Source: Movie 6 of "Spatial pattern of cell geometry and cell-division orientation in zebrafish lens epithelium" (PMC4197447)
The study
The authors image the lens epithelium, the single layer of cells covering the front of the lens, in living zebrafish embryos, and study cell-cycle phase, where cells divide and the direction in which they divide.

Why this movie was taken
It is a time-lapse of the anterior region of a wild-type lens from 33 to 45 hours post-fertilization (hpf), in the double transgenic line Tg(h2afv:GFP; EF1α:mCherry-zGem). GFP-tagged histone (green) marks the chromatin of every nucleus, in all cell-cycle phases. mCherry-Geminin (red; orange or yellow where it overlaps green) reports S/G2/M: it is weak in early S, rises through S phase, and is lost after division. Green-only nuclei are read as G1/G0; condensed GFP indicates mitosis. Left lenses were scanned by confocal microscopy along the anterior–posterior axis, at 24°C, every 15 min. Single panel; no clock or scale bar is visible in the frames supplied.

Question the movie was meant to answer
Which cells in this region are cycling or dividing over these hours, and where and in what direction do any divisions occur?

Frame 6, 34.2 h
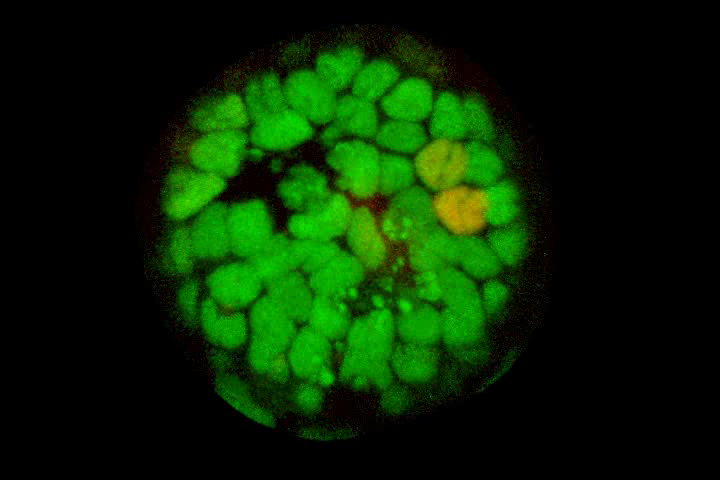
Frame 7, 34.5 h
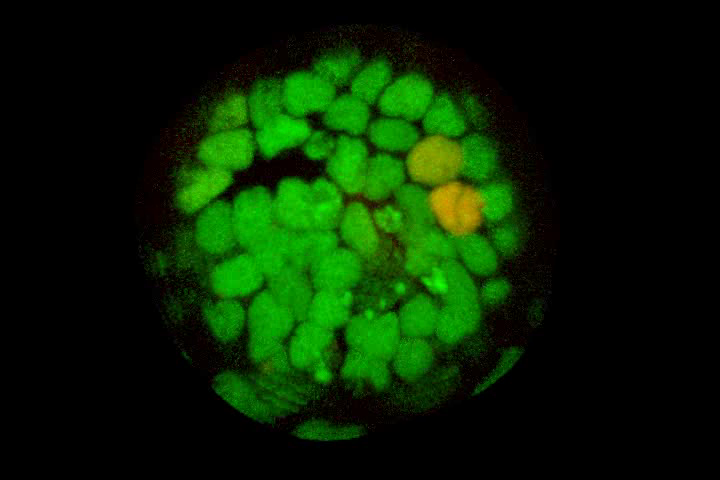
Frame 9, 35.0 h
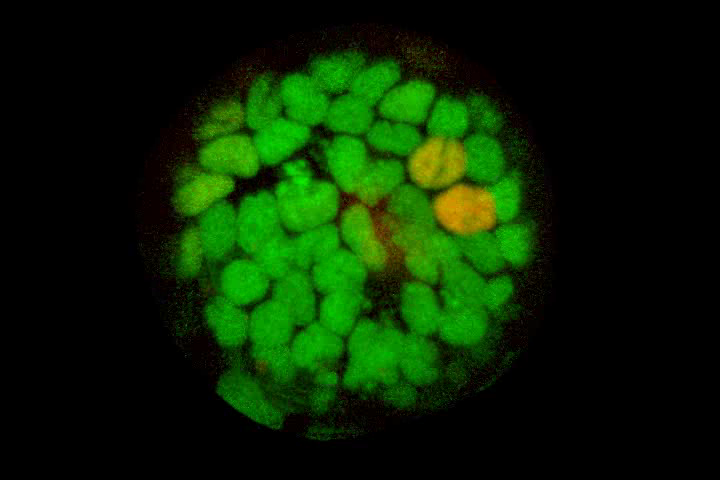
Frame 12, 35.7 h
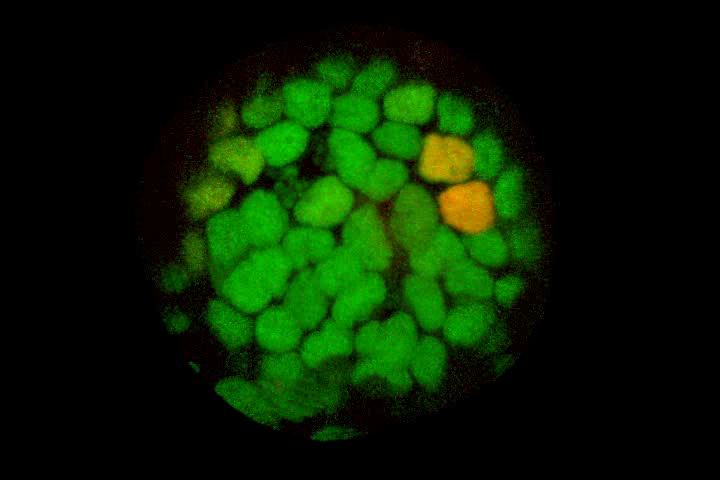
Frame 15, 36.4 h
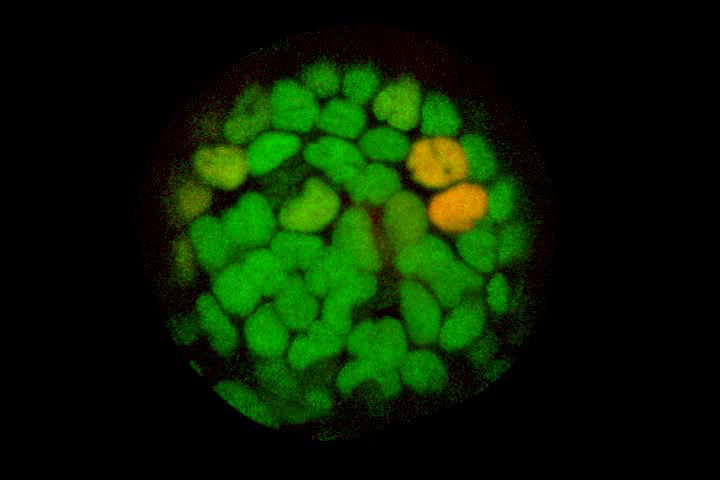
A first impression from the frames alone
Each probable death site has an immediate neighbour that soon becomes Geminin-positive, perhaps too soon for compensatory cycle re-entry. Seen: after the two deaths near 34 h, the nucleus touching the second corpse and the nucleus beside the first site both gain Geminin over the next hours. After the death near 40.3 h, the broad nucleus at its edge is faintly tinted by about 41.6 h and keeps rising. Known: dying epithelial cells can stimulate their neighbours to proliferate, but entry from G0 normally takes many hours. Inference: a lag of one to two hours suggests these neighbours were already in late G1. Two alternatives deserve a test: growing neighbours may be eliminating slower cells, or local crowding or stretch may drive both death and S-phase entry. With three sites and many cycling cells, coincidence remains possible.

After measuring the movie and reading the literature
Dying lens cells and new S-phase neighbours: no link
In one fish lens four spots show breaking-up nuclei and a few nearby cells start a new round of DNA copying, but such starts lie no closer to the deaths than chance would put them, and the clearest ones come within an hour, too soon for a resting cell to have been woken.

The claim was that each dying cell in the lens epithelium has a neighbour that soon enters S phase. The deaths and several of the onsets are real. The link is not supported.

Nuclei break up at four places in this one lens: three near 34 h, of which the bottom one is least certain, and one near 40 h. The bottom site was missed by the first reader, and its nearest S-phase onset is 174 pixels away.

The three named neighbours are unequal. The triangular nucleus abuts the upper-left corpse, with fragments on or in it, and reddens about an hour after break-up. The broad nucleus borders the late hole but is fourth nearest; its rise starts at 40.4 or 41.3 h, depending on the track, with the corpse first seen at 40.1 h. The cleft nucleus is seventh or eighth nearest to its supposed corpse, and its early red is haze from two deep, bright nuclei.

The needed test is whether onsets lie nearer to deaths than chance. Shuffling eight early onsets among 46 nuclei and six late onsets among 37 says no: one of four sites has an onset within 45 pixels, where 1.1 are expected (P 0.76). At 65 pixels, wide enough for all three named neighbours, it is three of four against 2.4 (P 0.47). Shuffling within inner and outer zones, or moving the first corpse to its stray fragments, changes nothing. One fact leans the other way: the only two early onsets among 15 inner nuclei are the triangle and the cleft. With four sites, a weak effect could be missed.

Timing also speaks against waking from rest. The paper's reporter is visible about half an hour into S phase, so a rise about an hour or less after break-up implies that the cell was committed at about the time of the death; this is inference. Where zebrafish epidermis compensates, p-ERK rises at 6 h and DNA synthesis at 18-20 h.

Cause, engulfment and apoptosis itself were not tested, and cannot be here: no ablation, caspase marker, membrane label or 3D stack. The other movies are single-time z-scans or short close-ups. Fig. S1 shows just two other lenses of this age, not supplied. Figures 1-4 and 6 and the supplement map cycling and division; none shows these deaths.

What remains is ordinary: occasional break-up in a layer where many cells are entering S phase. A late-G1 cell nudged by a dying neighbour is possible for one cell at one site, which is the number chance predicts.

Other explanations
1. Death tips a neighbour already in late G1 into S (about 8%). For: 1 of 4 sites has a contact neighbour coming on within about 1 h. Against: 1 of 4 is what chance gives. Untested by intervention.
2. Re-entry from G0 as compensation (about 1%). Against: lag about 1 h or less for triangle and broad; in zebrafish epidermis the BrdU response is reported at 18-20 h. The triangle nucleus was undivided at frame 50, 10 h on; Fig. S3C's example cell took about 8 h from S to M, so this is only weak evidence.
3. Crowding, stretch or competition drives both (about 6%). For: near-simultaneous timing. Against: no clustering of onsets near deaths. No membrane marker, so untested.
4. Optical artefact (about 5% for the whole; partly true for the cleft nucleus). Red haze from two bright nuclei seen in frame 1, matching deep fibre nuclei in Fig. 2C. Against: all three later have sharp red outlines.
Aside: three of four deaths fall in the first hour or so of imaging; mounting or light damage is possible and untested.

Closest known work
Nearest: PMC6400930 (opened, passages): zebrafish larval epidermis; dying basal stem cells release Wnt8a apoptotic bodies, neighbours engulf them and divide; BrdU rise at 20 h after drug removal. Same: fragments meet an epithelial neighbour. Differs: induced mass death, other tissue and stage, caspase and Wnt blocks, many-hour delay.
PMC11578469 (opened, passages): Mif on apoptotic vesicles, p-ERK in neighbours at 6 h, BrdU up 91% at 18 h. Same differences.
PMC12571905 (not opened, search abstract): stretch promotes division, crowding extrudes cells.
PMC9499537 (not opened, search abstract): apoptosis-induced ERK waves in colon monolayers, a possible faster signal.
PMC4197447 (source, opened): maps cycling, no death found.
Left as new: nothing supported; only an unlinked record of four break-ups in one lens.

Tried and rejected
Watershed segmentation with linking broke up lobed nuclei; replaced by drift-corrected template tracking, checked on overlays and strips. Green fades from 148 to 105 and frame 1 has 803 saturated red pixels, so red intensity, not a ratio, was used. The same hinge fit finds a far-off onset at frame 24.75, so it can find a rise. My first mock-site test used frame-10 positions for early sites and gave rates of 0.13-0.53 depending on radius and window; the low end at 45 px or 1.5 h was less friendly to coincidence. It was replaced by the label shuffle. My first report counted 2 of 4 sites by contact; by distance it is 1 of 4 within 60 px, since the broad nucleus falls just beyond. Limits: onset lists and duplicate seeds partly chosen by hand; some rim onsets judged by eye and rim tracks drift; one plane only; pixel size not given.

